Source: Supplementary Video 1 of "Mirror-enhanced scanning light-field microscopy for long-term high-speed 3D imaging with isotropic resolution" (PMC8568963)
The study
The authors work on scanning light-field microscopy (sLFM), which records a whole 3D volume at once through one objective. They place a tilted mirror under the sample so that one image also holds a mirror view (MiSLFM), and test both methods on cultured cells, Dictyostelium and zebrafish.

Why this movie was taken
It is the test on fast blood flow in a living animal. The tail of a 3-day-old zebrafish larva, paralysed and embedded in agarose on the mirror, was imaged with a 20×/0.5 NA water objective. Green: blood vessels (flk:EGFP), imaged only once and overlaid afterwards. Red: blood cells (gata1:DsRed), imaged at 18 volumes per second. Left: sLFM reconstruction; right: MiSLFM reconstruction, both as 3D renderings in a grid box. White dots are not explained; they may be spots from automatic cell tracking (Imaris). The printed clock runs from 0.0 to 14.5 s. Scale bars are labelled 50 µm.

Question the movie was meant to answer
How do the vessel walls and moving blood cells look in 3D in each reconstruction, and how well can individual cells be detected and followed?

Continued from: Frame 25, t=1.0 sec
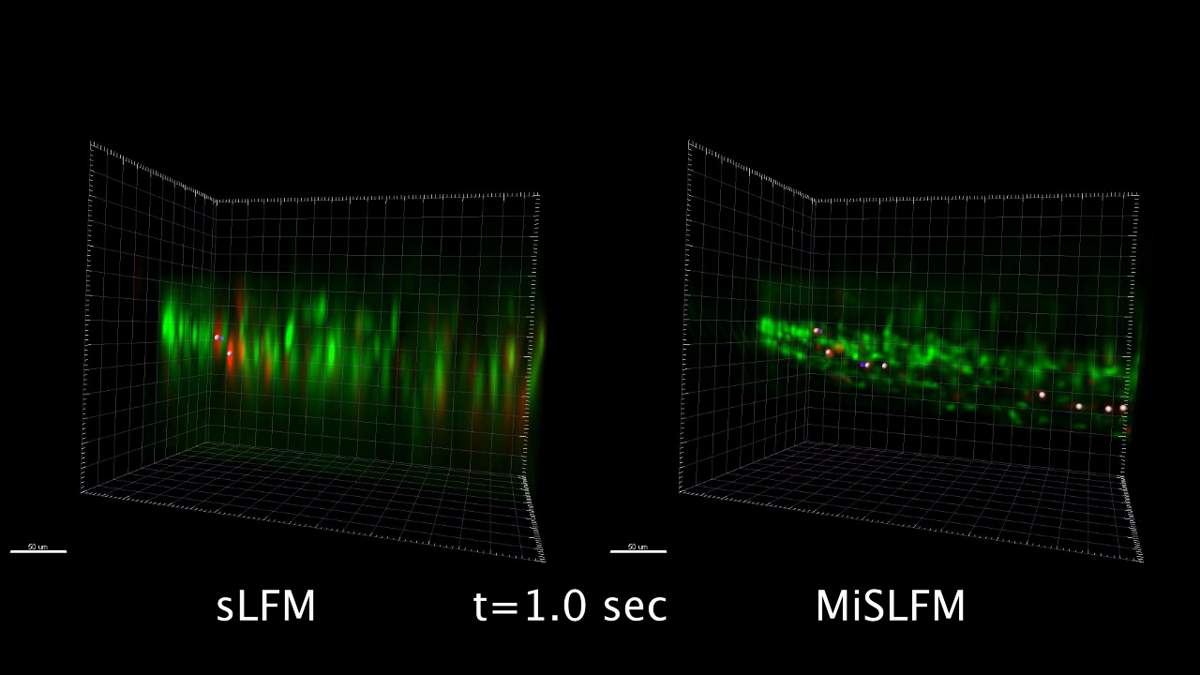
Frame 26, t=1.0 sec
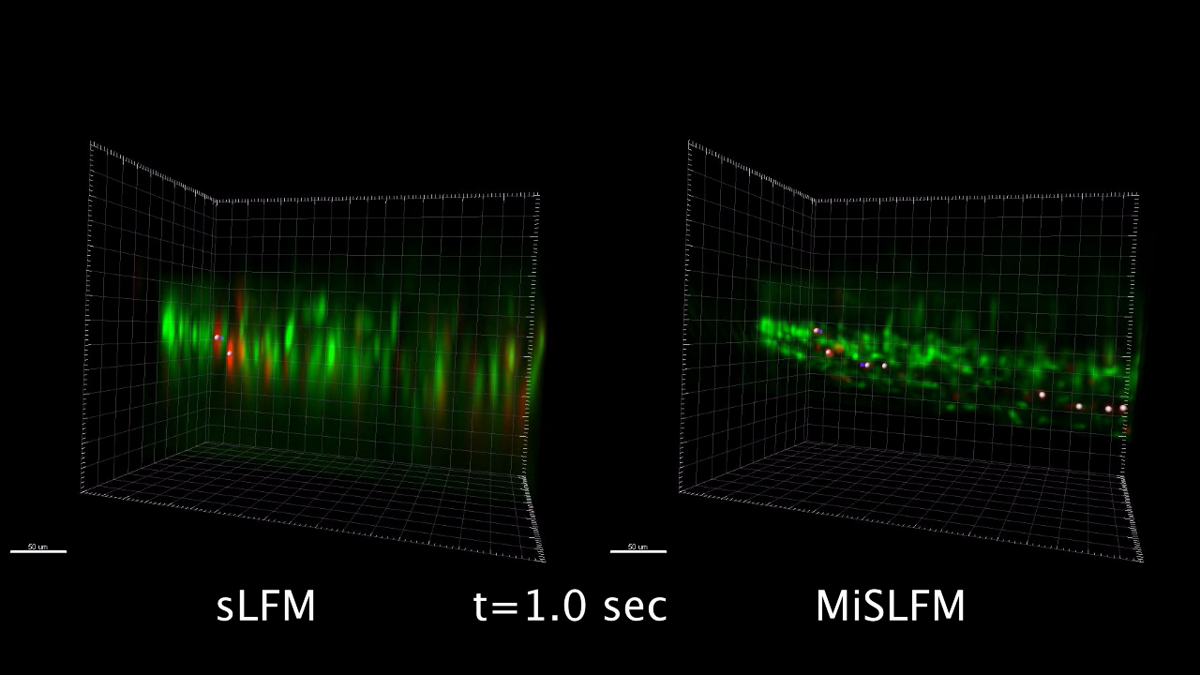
The blood cells did not visibly move: all eight dotted cells in MiSLFM and both in sLFM keep their places at 1.0 s, so the third volume is most likely still being held. This tells us nothing new about flow or heartbeat.

The held volume shows how the trails record direction. In MiSLFM, the inner cell carries a trail on its near-end side, as expected if it moved away from that end, while the uppermost cell's trail points the other way. The outer cell shows no clear trail, as expected of a track that began only one volume earlier and moved only 1-2 µm. Opposite flow does not rest on this pair alone, since the undotted cell at the far edge moved in the same direction as the uppermost cell.

In sLFM, a faint DsRed column also lies beyond the near end of the endothelial band, without EGFP. It could be a blood cell in a vessel too dim to see, but autofluorescence or a reconstruction artefact is equally possible.

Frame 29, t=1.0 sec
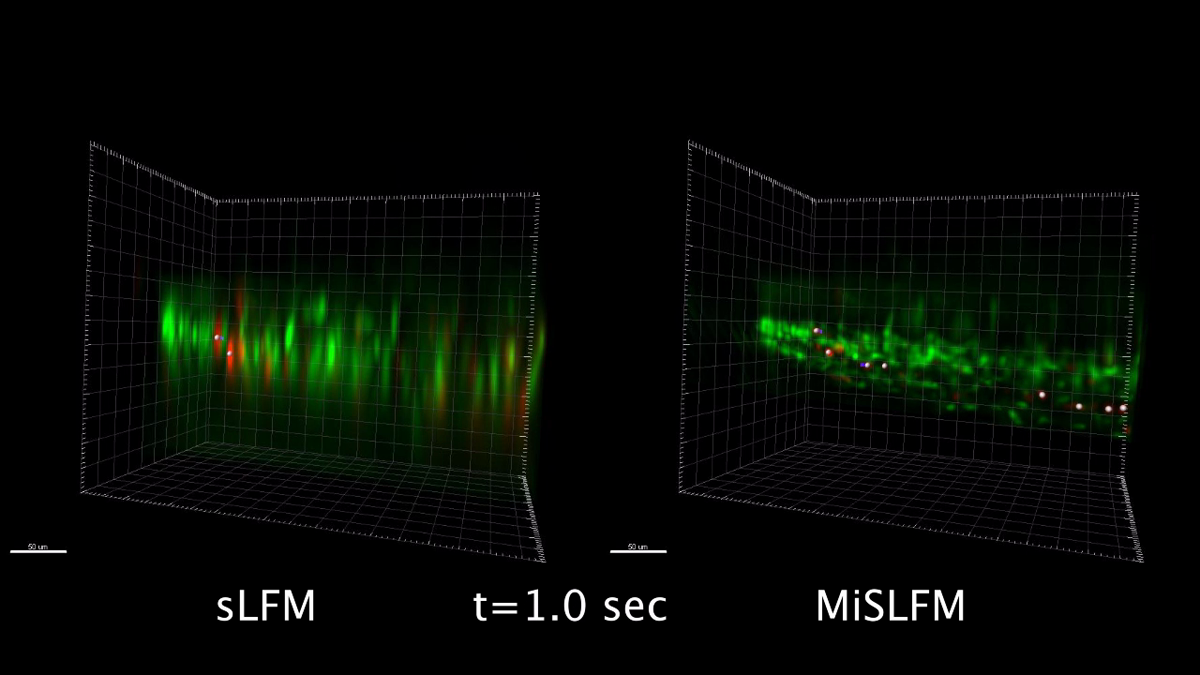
The blood cells did not visibly move: all eight dotted cells in MiSLFM and both in sLFM keep their places at 1.0 s. The third volume is most likely still being held, so flow and heartbeat remain untested over this interval.

The held volume does show how the far dotted cells are arranged. In MiSLFM, the last three lie almost in a row along the lower side of the endothelial band, roughly 10-30 µm apart, and the fourth sits slightly above them. None has a clear trail, in keeping with their small shifts so far. They could be erythrocytes travelling slowly in file through one vessel, perhaps a venous channel, or blood cells lodged in haematopoietic tissue. If they share a stream, they should keep their order and move together. In sLFM, DsRed in this region forms broad, overlapping columns without dots, so the same cells cannot be followed there individually.

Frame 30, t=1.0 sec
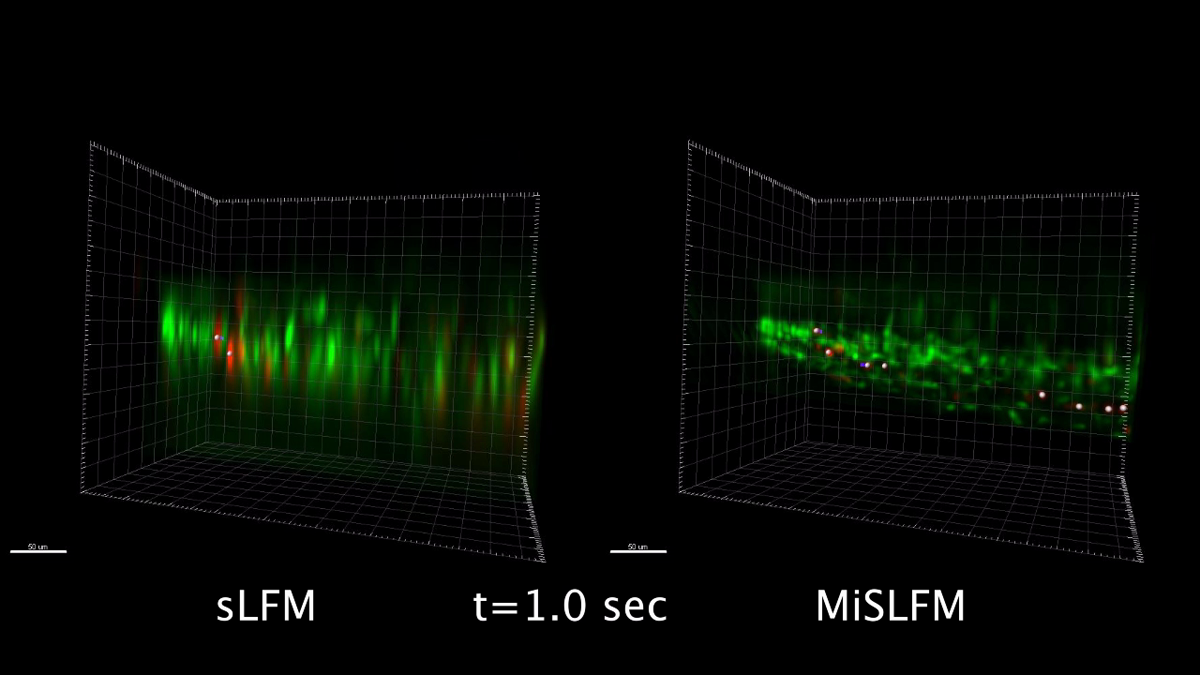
The blood cells did not visibly move: all eight dotted cells in MiSLFM and both in sLFM keep their places, and the clock stays at 1.0 s. The third volume is most likely still being held, so this says nothing new about flow or heartbeat.

The held volume does show that sLFM keeps some depth information despite its smearing. Beside the second dotted cell, a dimmer, undotted DsRed column is centred clearly higher along the depth axis than the two dotted cells, while the brighter DsRed column overlapping EGFP lies below it. This could be a blood cell in a vessel at another depth, perhaps an intersegmental vessel. MiSLFM shows only a faint, diffuse DsRed haze at the matching height, directly above the bright undotted patch, and no compact cell. That favours dim autofluorescence or stray reconstructed signal from the patch below over a single erythrocyte. If it is a circulating erythrocyte, it should move or vanish when the next volume appears.

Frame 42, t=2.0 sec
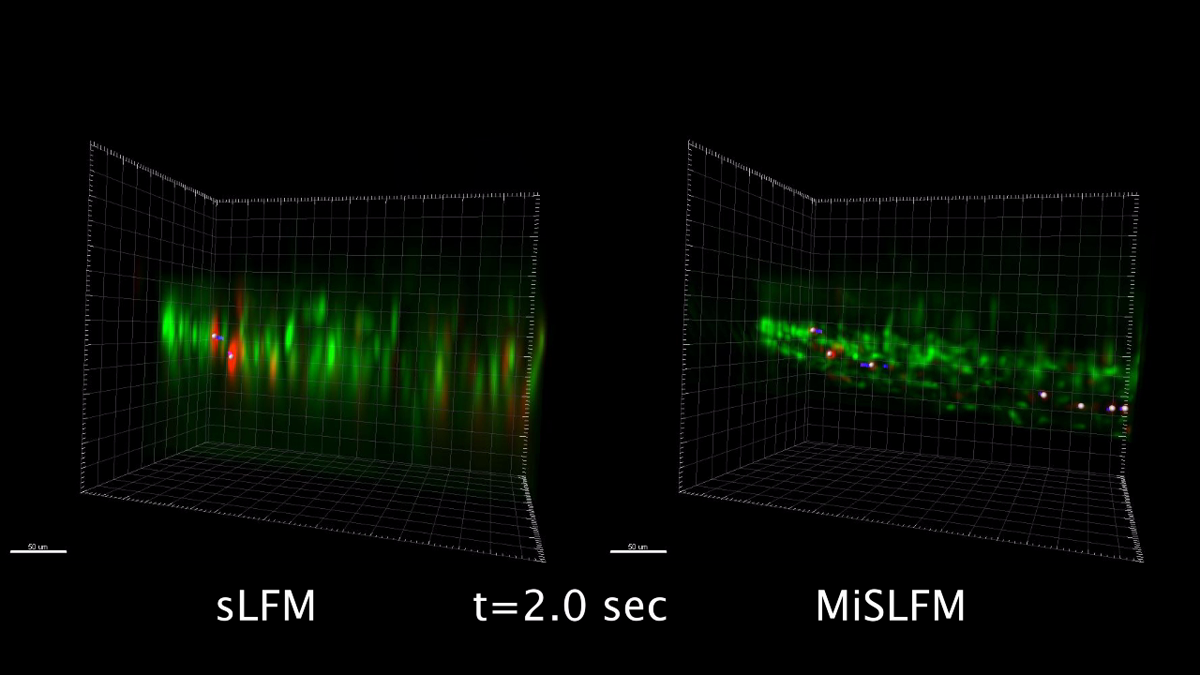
Blood cells continue to move slowly in opposite directions, now in two recognisable paths. Between 1.0 and 2.0 s, the uppermost dotted cell shifts another 2-3 µm toward the near end of the vessel band in both reconstructions. In MiSLFM, undotted DsRed cells elsewhere in the upper part of the band, including the one at the far edge, move about 3-5 µm the same way. In the lower part, the inner cell moves about 4 µm away from the near end and the far dotted cells about 1-2 µm. In sLFM, an undotted DsRed column overlapping EGFP moves with the inner cell, so it is probably the same erythrocyte, detected only in MiSLFM. An upper and a lower vessel carrying blood in opposite directions, as an artery and its returning vein would, is now the simplest reading.

The outer dot disappears by 2.0 s, leaving a short trail, but a compact DsRed cell lies just beyond the trail's end. The cell is still there and moving on; only its detection has lapsed. The higher sLFM column stays put, which argues against a freely circulating erythrocyte.

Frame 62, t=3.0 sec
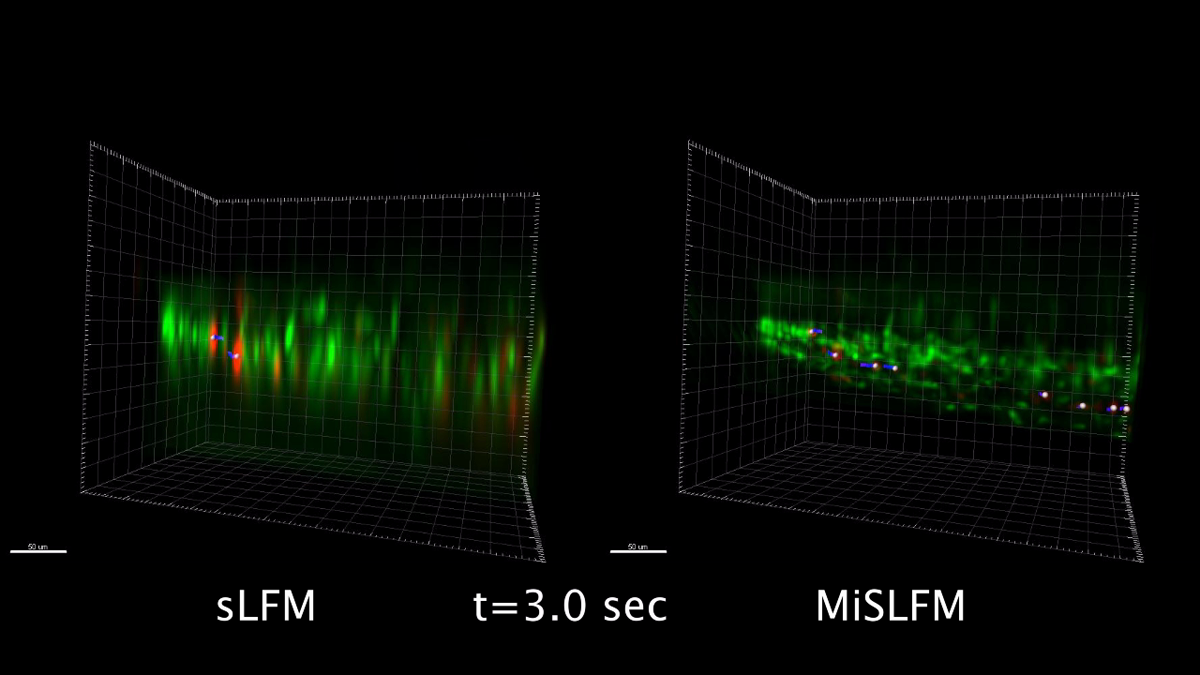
The second dotted blood cell, which I had suggested was lodged, is now travelling. Between 2.0 and 3.0 s it moves about 5 µm away from the near end of the vessel band in both reconstructions, and its bright sLFM DsRed column shifts with it and gains a trail. The inner and outer cells of the MiSLFM pair move about 3 µm the same way, so these cells may share one slow stream. The far dotted cells have each advanced 4-6 µm in this direction since the start, 1-2 µm of it in this second, and have kept their order. They are therefore erythrocytes moving in file in the lower part of the band, not lodged cells.

The uppermost cell slows to about 1 µm and no longer gains much toward the near end, although upper cells farther along keep moving that way at 3-5 µm/s. It may have met a bend or a wall.

The outer MiSLFM dot returns by 2.5 s, slightly farther along, with a trail behind it, as expected of a dim cell missed for one volume. The higher sLFM column hardly changes and is still a candidate for background.

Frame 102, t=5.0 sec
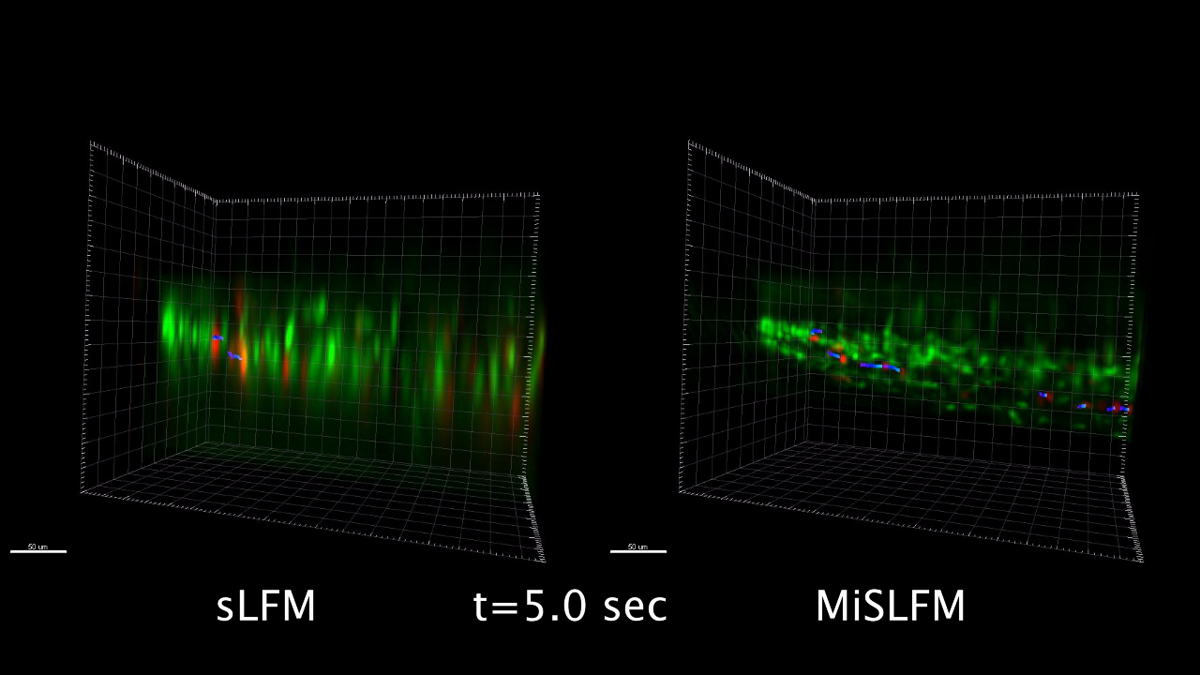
The uppermost blood cell is turning, not stopping. From 3.0 to 5.0 s its position along the tail changes by only about 3 µm, but in MiSLFM it sinks about 6 µm from the upper toward the lower part of the vessel band and begins to move away from the near end. It probably follows a bend that joins the upper vessel to the lower one. In zebrafish larvae the dorsal aorta loops into the caudal vein in the tail (PMC10706262, PMC7518251). The bend would make the near end the caudal end, with the upper vessel arterial and the lower one venous.

Both streams support this. The second, inner and outer cells advance 5-8 µm away from the near end, and in MiSLFM the inner and outer trails nearly join, as expected of cells in file in one vessel. Upper cells move about 9 µm toward the bend over the same time, and at the far edge another cell is entering. The higher sLFM column still does not move.

All dots vanish after 4.0 s while DsRed persists, so tracking or its display has probably ended; the cells have not left.

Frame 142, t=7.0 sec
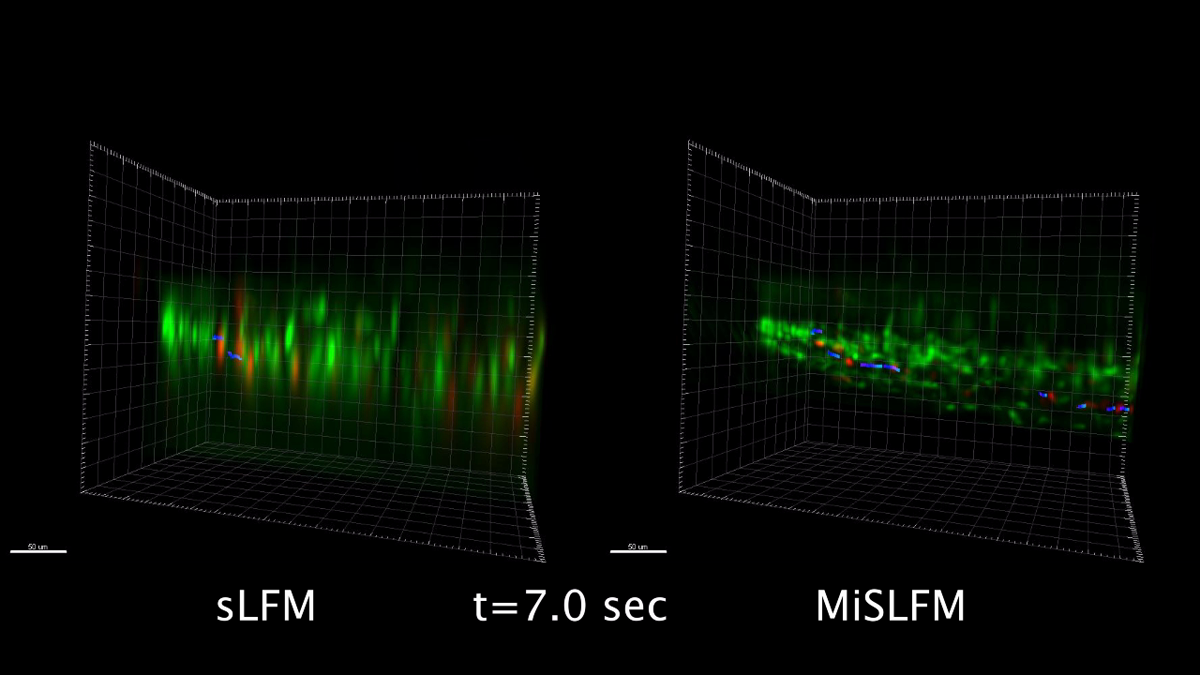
The first blood cell has rounded the bend and now travels with the returning stream. From 5.0 to 7.0 s its DsRed signal moves about 4-5 µm away from the near end in both reconstructions while sinking further in MiSLFM, on a line leading toward the place where the second cell started. The second and inner cells move about 5 and 8 µm the same way, the fainter outer cell about 4 µm. A smooth turn from the upper path into the lower one fits the aorta passing into the caudal vein better than a cell pushed back by fluctuating flow or released from a wall.

Upper cells keep moving toward the bend, and the new far-edge cell advances about 7 µm in sLFM. The higher sLFM column and a patch now exposed behind the second cell stay fixed. That patch has been there since the start and was merely passed, so it is a lodged cell or background, and its stillness rules out drift of the whole tail.

By the clock the cells average only 2-4 µm/s in both streams, very slow for a main artery or vein unless the displayed volumes are consecutive ones shown slowly.

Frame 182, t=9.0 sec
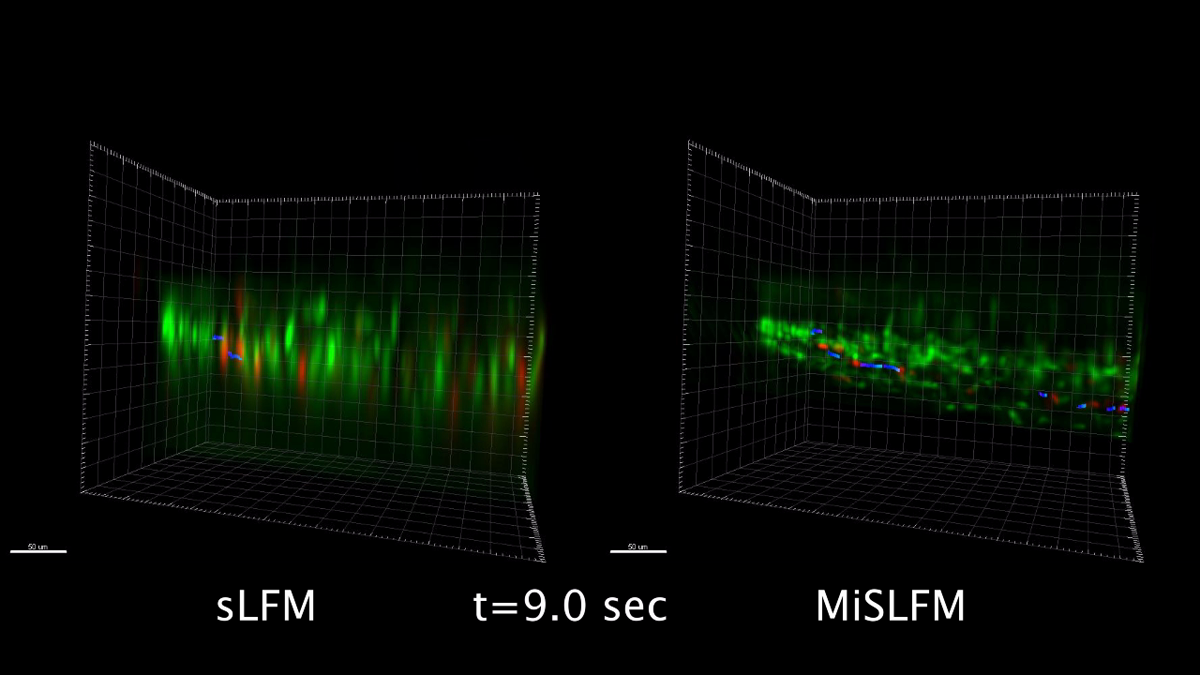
The returning stream carries the second and inner blood cells onward, both advancing about 6 µm away from the near end of the vessel band and keeping nearly the same spacing. They move in small, fairly even steps with no beat-like surge, although half-second steps could hide a heartbeat. The inner cell's sLFM column loses its EGFP overlap, so it has passed a spot of depth-smeared endothelium. The first cell, just past the bend, advances only about 3 µm, probably because it is still in the slower or obliquely viewed stretch of the turn.

The patch behind the second cell stays in place and now stands apart, supporting a lodged cell or background.

The opposite stream is equally clear. At the far edge a DsRed cell moves about 9 µm toward the near end in both reconstructions, and in MiSLFM it lies in the upper part of the band, well above the returning cells. Other upper cells move the same way nearer the bend, and a further cell enters at the far edge behind it. Matching movement in both views argues against a reconstruction or edge effect.

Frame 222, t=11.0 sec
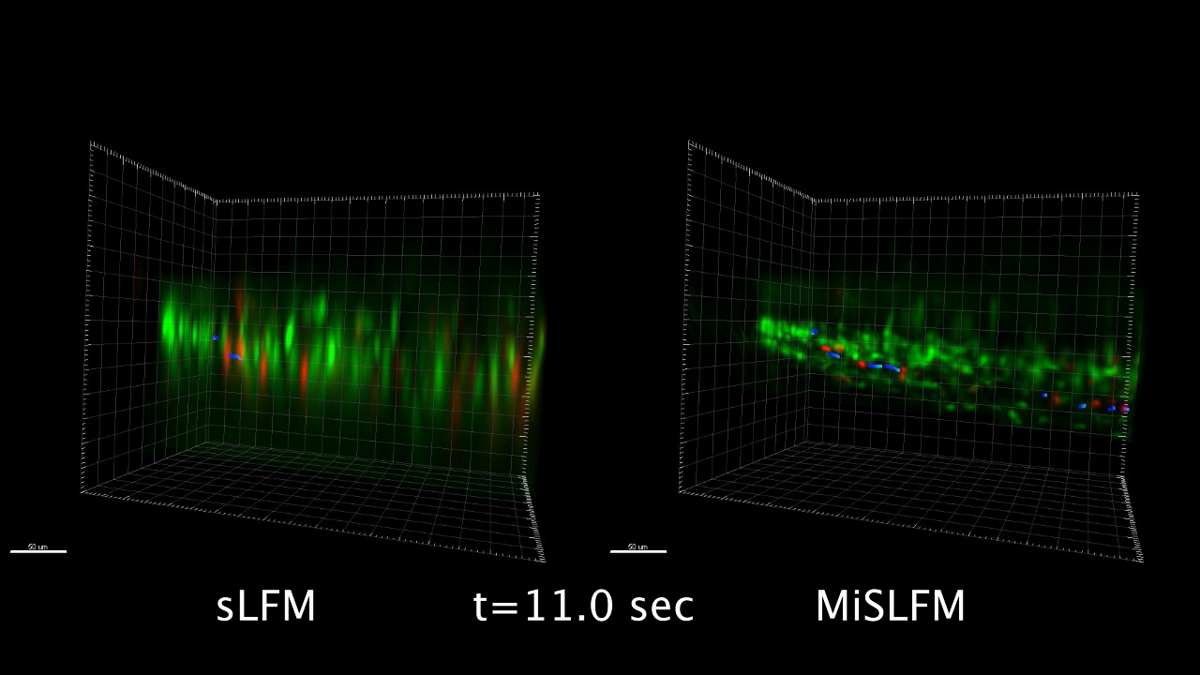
The inner cell slows in the returning stream, while cells in the upper vessel keep coming the opposite way. Over these 2 s the second cell advances about 6 µm, as before, but the inner cell only about 2 µm, so their spacing closes. The outer cell ahead also slowed when it reached this same stretch, from about 4-5 µm/s at the start to about 2 µm/s after 5.0 s. A shared slow place points to the vessel: it may widen, join a branch or bend across the view there. In MiSLFM the inner cell's signal is drawn out vertically at this point, which fits a bend, although two cells overlapping would look similar. The first cell still creeps 2-3 µm, and the patch between it and the second cell stays fixed.

The far-edge cell shifts another 5-6 µm toward the near end in both reconstructions, in steady steps, and begins to overlap a different EGFP column in sLFM. Fainter DsRed follows behind it. This persistent file of cells fits an artery feeding the bend, though its speed by the clock is far below usual arterial flow.

